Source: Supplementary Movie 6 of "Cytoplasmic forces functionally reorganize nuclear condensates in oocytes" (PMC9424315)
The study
The authors film living mouse oocytes, held in prophase I, and change the cytoskeletal forces that stir the cytoplasm and shake the nucleus, to test whether these forces affect liquid-like droplets inside the nucleus.

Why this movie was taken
It compares droplets over a longer period in oocytes at the NSN stage (an earlier stage of late growth, with decondensed chromatin). Four nuclei are shown side by side, left to right: control; +Nocodazole (microtubules disrupted, used to amplify nuclear agitation); +Taxol (microtubules stabilised, used to obstruct forces reaching the nucleus); and FMN2-/- (lacks the actin nucleator Formin2, so actin-based stirring is disrupted). Drugs were added 10 min before filming. The only signal shown is SRSF2-GFP, a nuclear speckle marker, apparently in inverted grey (darker = more signal); it labels droplets and, more weakly, the surrounding nucleoplasm. Each frame is a 40 µm z-projection. Starting droplet numbers differ slightly between conditions. Nine frames, clock in hh:mm from 00:00 to 01:36, so about 12 min apart. Scale bar 5 µm.

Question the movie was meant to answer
How do the droplets in the nucleus behave over about an hour and a half in each of the four conditions?

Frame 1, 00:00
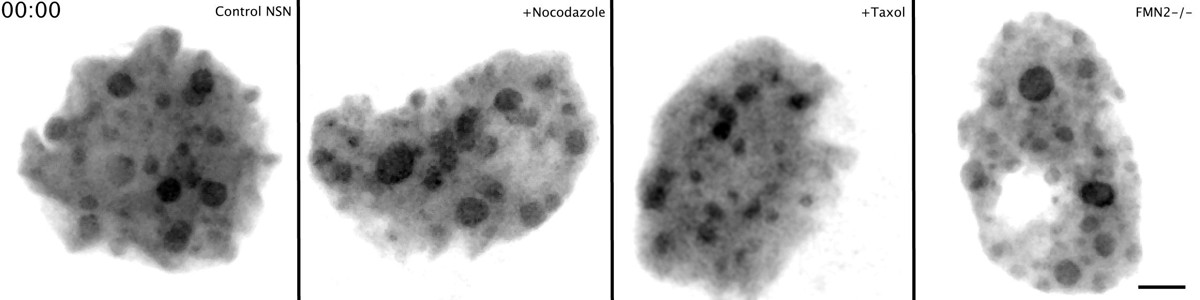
Each panel shows the nucleus of a growing mouse oocyte in prophase I, where the splicing factor SRSF2 exchanges between the nucleoplasm and dense nuclear speckles. These speckles behave as liquid-like droplets, so two that meet can fuse and round up. From other work, actin filaments nucleated by Formin2, with myosin motors, stir the cytoplasm and batter the nuclear envelope, while microtubules modulate that agitation. The experiment asks whether such forces, passed into the nucleus, help droplets move, collide and coalesce.

All four nuclei begin with many SRSF2 droplets of mixed sizes in a weaker nucleoplasmic pool. The control nucleus has a lobed outline, consistent with a soft envelope under uneven force. The Nocodazole nucleus is already deeply indented, probably pushed from outside after ten minutes in the drug; beside its largest droplet lies a crowd of smaller, irregular ones, candidates for fusion, though the projection may overlay droplets at different depths. The Taxol nucleus holds mostly small droplets. The Formin2-lacking nucleus is elongated, with several well-rounded droplets and a large region excluding SRSF2, probably the nucleolus. It, too, has a bumpy edge, so shape alone cannot report active force. Because the nuclei start differently, each must be judged against its own beginning.

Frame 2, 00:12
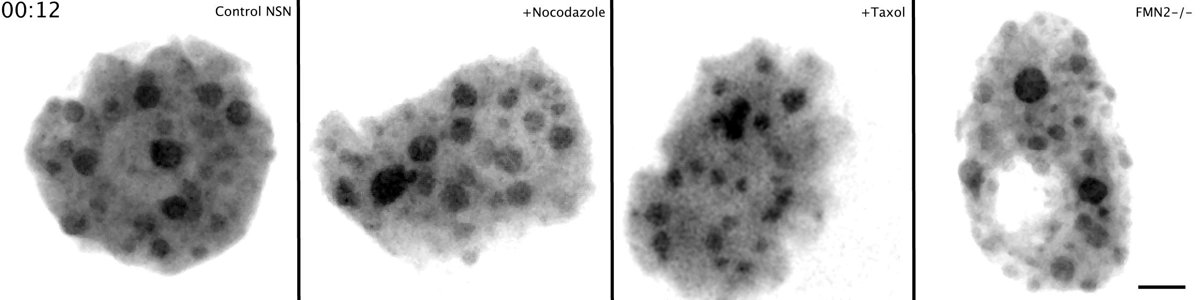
Over these twelve minutes the Formin2-lacking nucleus barely rearranges, while the other three reorganise. Its largest droplet, the rounded one beside the SRSF2-free region and most of its smaller droplets keep their places, as expected if little actin-driven force reaches the interior.

The control nucleus loses its lobes and rounds up, and its droplets shift so far that few can be matched, so envelope and contents are both mobile. A pale round zone, probably the nucleolus, comes into clearer view. In Nocodazole, the irregular crowd gives way to separate, rounder droplets. Some may have fused, although drifting apart in depth could look similar. The largest droplet carries a small one on its flank, joined by a narrow neck, where a bump already lay at the start. In companion films of this study, touching SRSF2 droplets round into one within about 15 s, so a neck lasting twelve minutes is more likely overlap or repeated contact than fusion under way.

The Taxol nucleus is not frozen: its envelope reshapes and several droplets gather into an irregular cluster. They touch, or overlap in projection, without having rounded into one.

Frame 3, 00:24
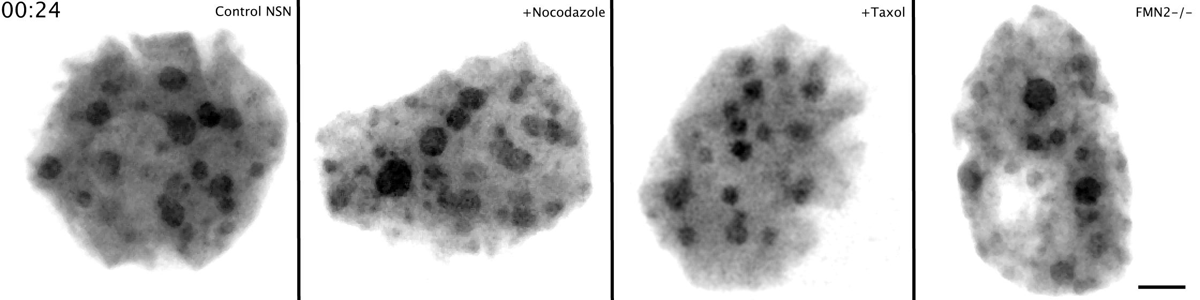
The largest Nocodazole droplet has lost its necked companion and is now a single round body. Fusion is possible, since surface tension pulls joined droplets into one, but the companion was so small that absorbing it would hardly enlarge a droplet nearly 4 µm wide, and small droplets still lie close by, so it may simply have moved off. Nearby, several droplets line up almost touching and others form doublets, so encounters continue, though depth overlap may account for some.

In Taxol, the cluster comes apart into separate droplets, so that gathering was probably overlap or brief contact rather than early fusion. Most of its other droplets can be followed, a quiet interval inside the nucleus. Its deep notch opens out while new clefts form on the opposite side, so stabilising microtubules has not stopped envelope movement.

The control nucleus regains sharp indentations, showing that its rounding was a passing fluctuation, and its droplets are again widely reshuffled. The Formin2-lacking nucleus keeps most droplets traceable, but its two largest come from about 13 to 11 µm apart and the SRSF2-free region shrinks from roughly 48 to 26 µm². Its long axis does not turn, so tilting out of the plane is one explanation; motion is reduced rather than absent.

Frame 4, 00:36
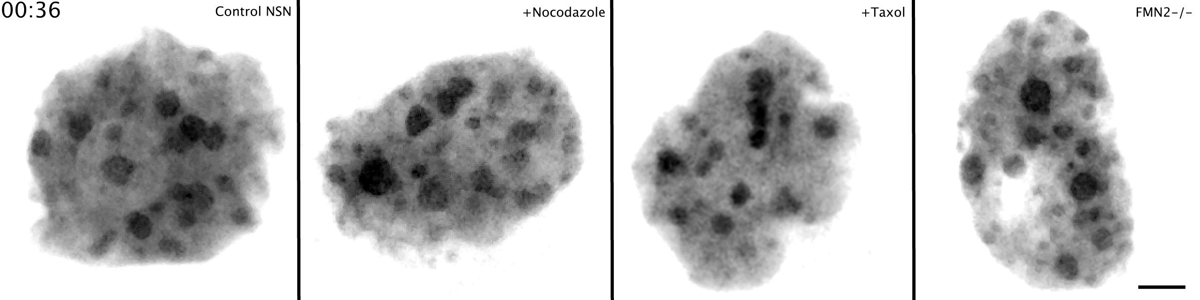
In Nocodazole, droplets keep meeting: two large ones that were nearly touching now form one waisted body. In companion films of this study, fusing SRSF2 droplets lose their waist within about 15 s, so catching one mid-fusion is possible but contact or overlap in depth is likelier. Their large neighbour has become angular, perhaps squeezed by its surroundings. Where several small, irregular droplets lay below it, there is now a broad droplet with a small one beside it, which could reflect merging or rearrangement in depth.

In Taxol, droplets that had separated now stack into a beaded column, still individually visible, so encounters recur without clear completed fusion. Its envelope forms deep notches, confirming that the nucleus remains deformable. The control nucleus smooths its large indentations and again reshuffles its droplets, with some bunching near one edge.

The Formin2-lacking nucleus keeps its two largest droplets separate, with little change in spacing. The SRSF2-free region reopens a little, and a smaller droplet now borders it, consistent with slow tilting or local drift.

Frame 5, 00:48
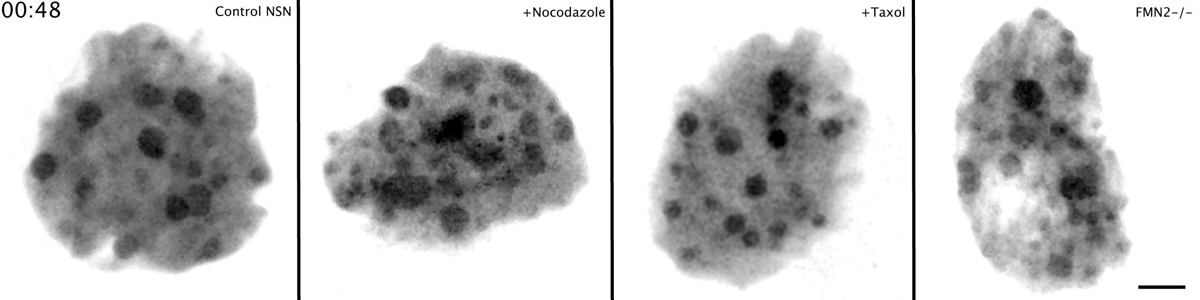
The Nocodazole nucleus is stirred so strongly that its large droplets can no longer be matched with confidence. The big round droplet has left its place, a broad, paler oval body lies nearby, and an irregular dark body occupies the middle. That body's very dark core with paler flanks is probably droplets stacked in depth, since an unrelaxed fusion would last only seconds. The waisted pair is also lost, so its suspected fusion stays unconfirmed. One round droplet now sits against the envelope, which has sunk inward beside it, so envelope and contents are displaced together.

In Taxol, the beaded column breaks up: its lowest member is now a separate round droplet, while the upper ones stay clustered, again contact or overlap without clear fusion. Its deep notches relax. The control reshuffles again, with mostly round, separate droplets, one pair side by side, and a new sharp cleft.

The Formin2-lacking nucleus still keeps its two largest droplets about 11 µm apart, but the lower one has broadened, probably by touching or overlapping a neighbour. The SRSF2-free region keeps its extent, with slightly more signal over it.

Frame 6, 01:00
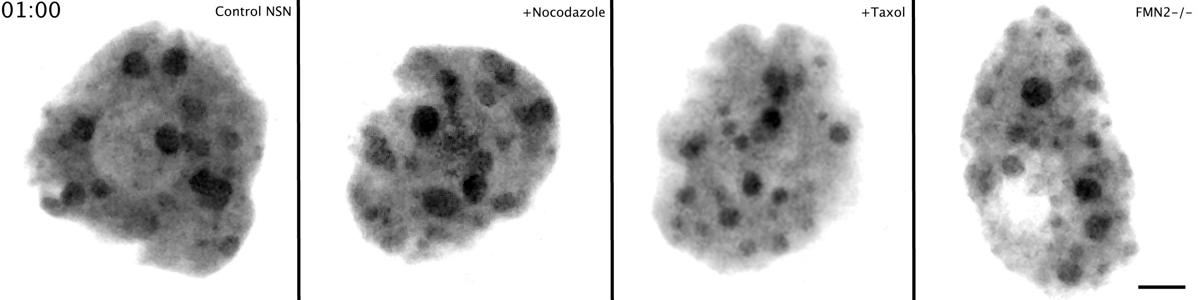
The Nocodazole nucleus is still strongly stirred. It has become more compact, with a deep cleft, and its irregular central body is gone. A dense round droplet now lies beside the cleft, but it could be that body after rounding up or the droplet formerly at the envelope displaced inward, so fusion is not established. A granular patch and uneven column of SRSF2 remain near the centre, while touching droplets below offer another fusion candidate.

The control nucleus becomes more angular, yet several larger droplets can now be followed through the change. The side-by-side pair probably becomes an elongated, two-lobed body, more likely contact or overlap than coalescence, since a merging pair should round up within seconds. The pale round zone, probably the nucleolus, stands out more clearly than before.

Several Taxol droplets stay near their former positions, a quieter interval, although the envelope still reshapes.

In the Formin2-lacking nucleus, the broadened lower droplet is round again, probably because an overlapping neighbour moved off. The SRSF2-free region stays about the same size.

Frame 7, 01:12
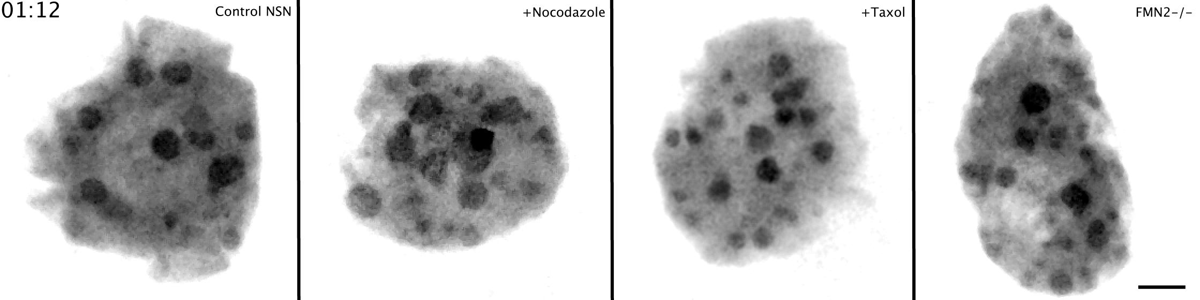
In the control nucleus, most large droplets can be matched even as the envelope throws out angular protrusions, so envelope deformation does not always scramble the interior. The two-lobed body becomes more compact, but it is still uneven and not round. Because touching SRSF2 droplets round up within seconds in companion films, a pair turning and overlapping more deeply in depth fits better than a fusion. Two droplets near the upper envelope, each about 3 µm wide, stay separate.

The Nocodazole nucleus again reorganises beyond tracking. Its cleft opens, the nucleus flattens, and the granular column gives way to large, lobed bodies crowding the centre. A very dark, blocky patch lies over a paler, broader body. Such a sharp intensity step suggests overlap in depth more than a mixed, completed fusion.

The Taxol nucleus loses its top notch, and its stacked droplets spread into distinct neighbours, again without clear merging. The Formin2-lacking nucleus keeps its two largest droplets about 12 µm apart, while its SRSF2-free region falls from roughly 32 to 8 µm². Signal rises across this whole nucleus at the same time, so brightness may add to an out-of-plane tilt or nucleolar shift.

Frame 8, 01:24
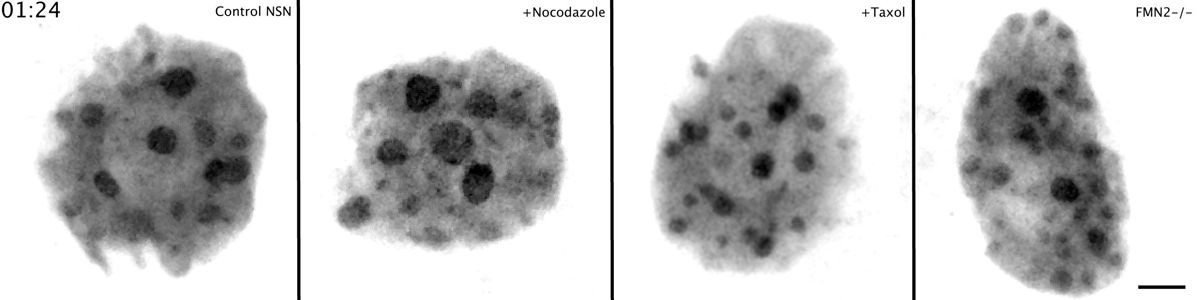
In the control, two neighbouring droplets near the upper envelope are replaced by one larger droplet, the best candidate for a completed fusion so far. Each was about 3.0 µm wide and the new one is about 3.6 µm, close to the 3.8 µm expected if their volumes add; one moving behind the other remains possible. Most other large droplets can still be followed. The two-lobed body now shows as a joined pair, still without rounding into one.

In the Nocodazole nucleus, the crowded, lobed SRSF2 bodies give way to several large, mostly round, well-spaced droplets. Mergers that relaxed under surface tension probably contributed, as expected if strong agitation drives collisions, but separation of stacked droplets would look similar. One oval droplet remains unevenly dense, so it may still be two overlapping bodies. Another sits in a bulge of the envelope.

The Taxol nucleus pushes out a broad lobe while its droplets form new doublets and a tailed body, contacts not yet rounded into single droplets. The Formin2-lacking nucleus keeps its two largest droplets apart, with only slight drift, and its SRSF2-free region is now a faint remnant.

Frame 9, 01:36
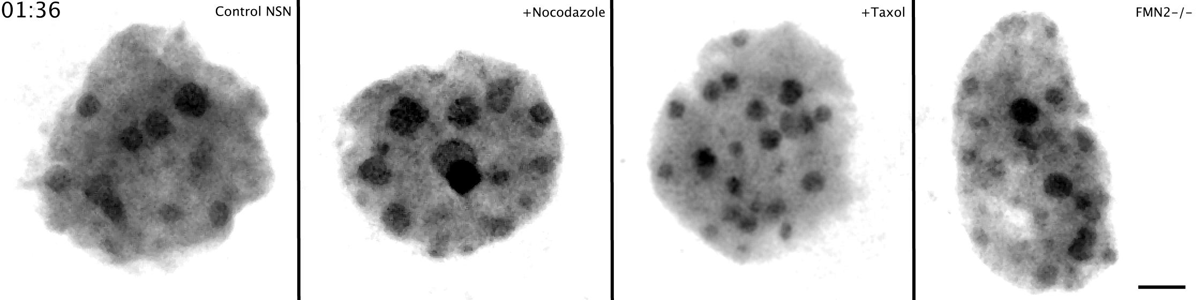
The Nocodazole nucleus rounds up and draws in its bulge, yet most of its large SRSF2 droplets can be matched, a rare quiet interval. The unevenly dense oval is probably now the compact, very dark body, about 3.5 µm wide, lying across the paler central droplet. Its abrupt edge favours overlap in depth over mixing; its signal is clipped at the display limit, so its true density is unknown and this is not evidence of completed fusion.

The control nucleus withdraws its lower protrusions and its large upper droplet stays single, about 3.8 µm wide, which supports the earlier fusion; two more droplets line up with it without merging. In Taxol, the lobe retracts, the tailed body gives way to small, mostly separate droplets, and few of them can be matched, a large rearrangement for this nucleus. The Formin2-lacking nucleus bends slightly; its two largest droplets stay separate but come to about 9 µm apart, from 10.5, while smaller ones bunch beside the envelope.

Over the movie, Nocodazole ends with several large droplets, Taxol with many small ones, and the Formin2-lacking nucleus moves least inside. This fits cytoskeletal force promoting collision and coalescence, though one nucleus per condition cannot establish it.

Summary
SRSF2 moves between the nucleoplasm and liquid-like speckles, which can grow by colliding and fusing. From other work, Formin2 knockout oocytes lack cytoplasmic actin filaments, and actin-driven vesicle activity pushes on the nucleus (PMC7054987); speckles go from scattered in NSN to aggregated in SN oocytes (PMC11982682). In companion films of this study, touching droplets round into one within about 15 s, so shapes that stay waisted for minutes are probably contact or depth overlap.

All four nuclei began with many droplets. The control changed outline repeatedly and reshuffled its droplets widely until 00:48, then more gently; it ended with fewer distinct ones, after one likely fusion at 01:24. The Nocodazole nucleus, deeply indented at 00:00, was scrambled beyond tracking from 00:48 to 01:12, and by 01:24-01:36 held mainly large, well-spaced droplets. The Taxol nucleus kept deforming; its droplets clustered and separated repeatedly (00:12-00:24, 00:36-00:48), with quiet intervals and a large rearrangement at the end, leaving many small ones. The Formin2-lacking nucleus kept most droplets traceable between frames, but its two largest slowly came from about 13 to 9 µm apart without merging. Movement therefore varied more clearly between nuclei than fusion did.

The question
The movie answers partly. Control droplets are mobile and look fewer by 01:36; the clearest fusion candidate in the movie is here, two droplets of about 3.0 µm replaced by one of 3.6-3.8 µm (01:12 to 01:24), as volume addition predicts. Nocodazole droplets reorganise strongly and coarsen: well-resolved droplets at least 3 µm wide rise from about two at 00:00 to five at 01:36, though no single fusion can be followed. Taxol droplets move and touch, but no merger is convincing, and they stay small. Formin2-lacking droplets move least: about eight in ten of the most prominent can be matched between frames, against three or four in the others. This fits cytoskeletal agitation promoting collision and coalescence. However, there is one nucleus per condition, starting populations differ, frames are 12 minutes apart, and the projection hides depth, so fusion rates cannot be measured.

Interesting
1. The Nocodazole nucleus changes from elongated and indented at 00:00 to compact and round by 01:36, its projected area falling from about 500 to 420 µm². Uneven pushing may have eased or the nucleus may have reoriented; crowding could also raise droplet encounters. The Formin2-lacking nucleus loses a similar fraction while staying elongated, so the area loss is not specific to Nocodazole. The shape change is clear, its cause unknown. Three-dimensional volume measurements with actin imaging would test this.

2. A very dark, sharp-edged SRSF2 body overlies a paler one in the Nocodazole nucleus at 01:12 and 01:36. Stacking is likely; movement during collection of the depth slices is another possibility, and a denser, less fluid condensate that mixes slowly a third. I have low confidence in the last, because the signal is clipped. Unclipped optical sections and photobleaching recovery would separate them.

3. In the Formin2-lacking nucleus, the SRSF2-free region, probably the nucleolus, falls from about 42 µm² at 00:00 to 11 µm² at 01:36, mostly in steps at 00:24 and 01:12, while the two largest droplets draw closer and the long axis hardly turns. Tilting out of the plane could explain both; slow nucleolar displacement or droplets passing over it are alternatives, and a rise in overall signal at 01:12 may exaggerate the later step. A nucleolar marker and a chromatin marker tracked in three dimensions would distinguish these.

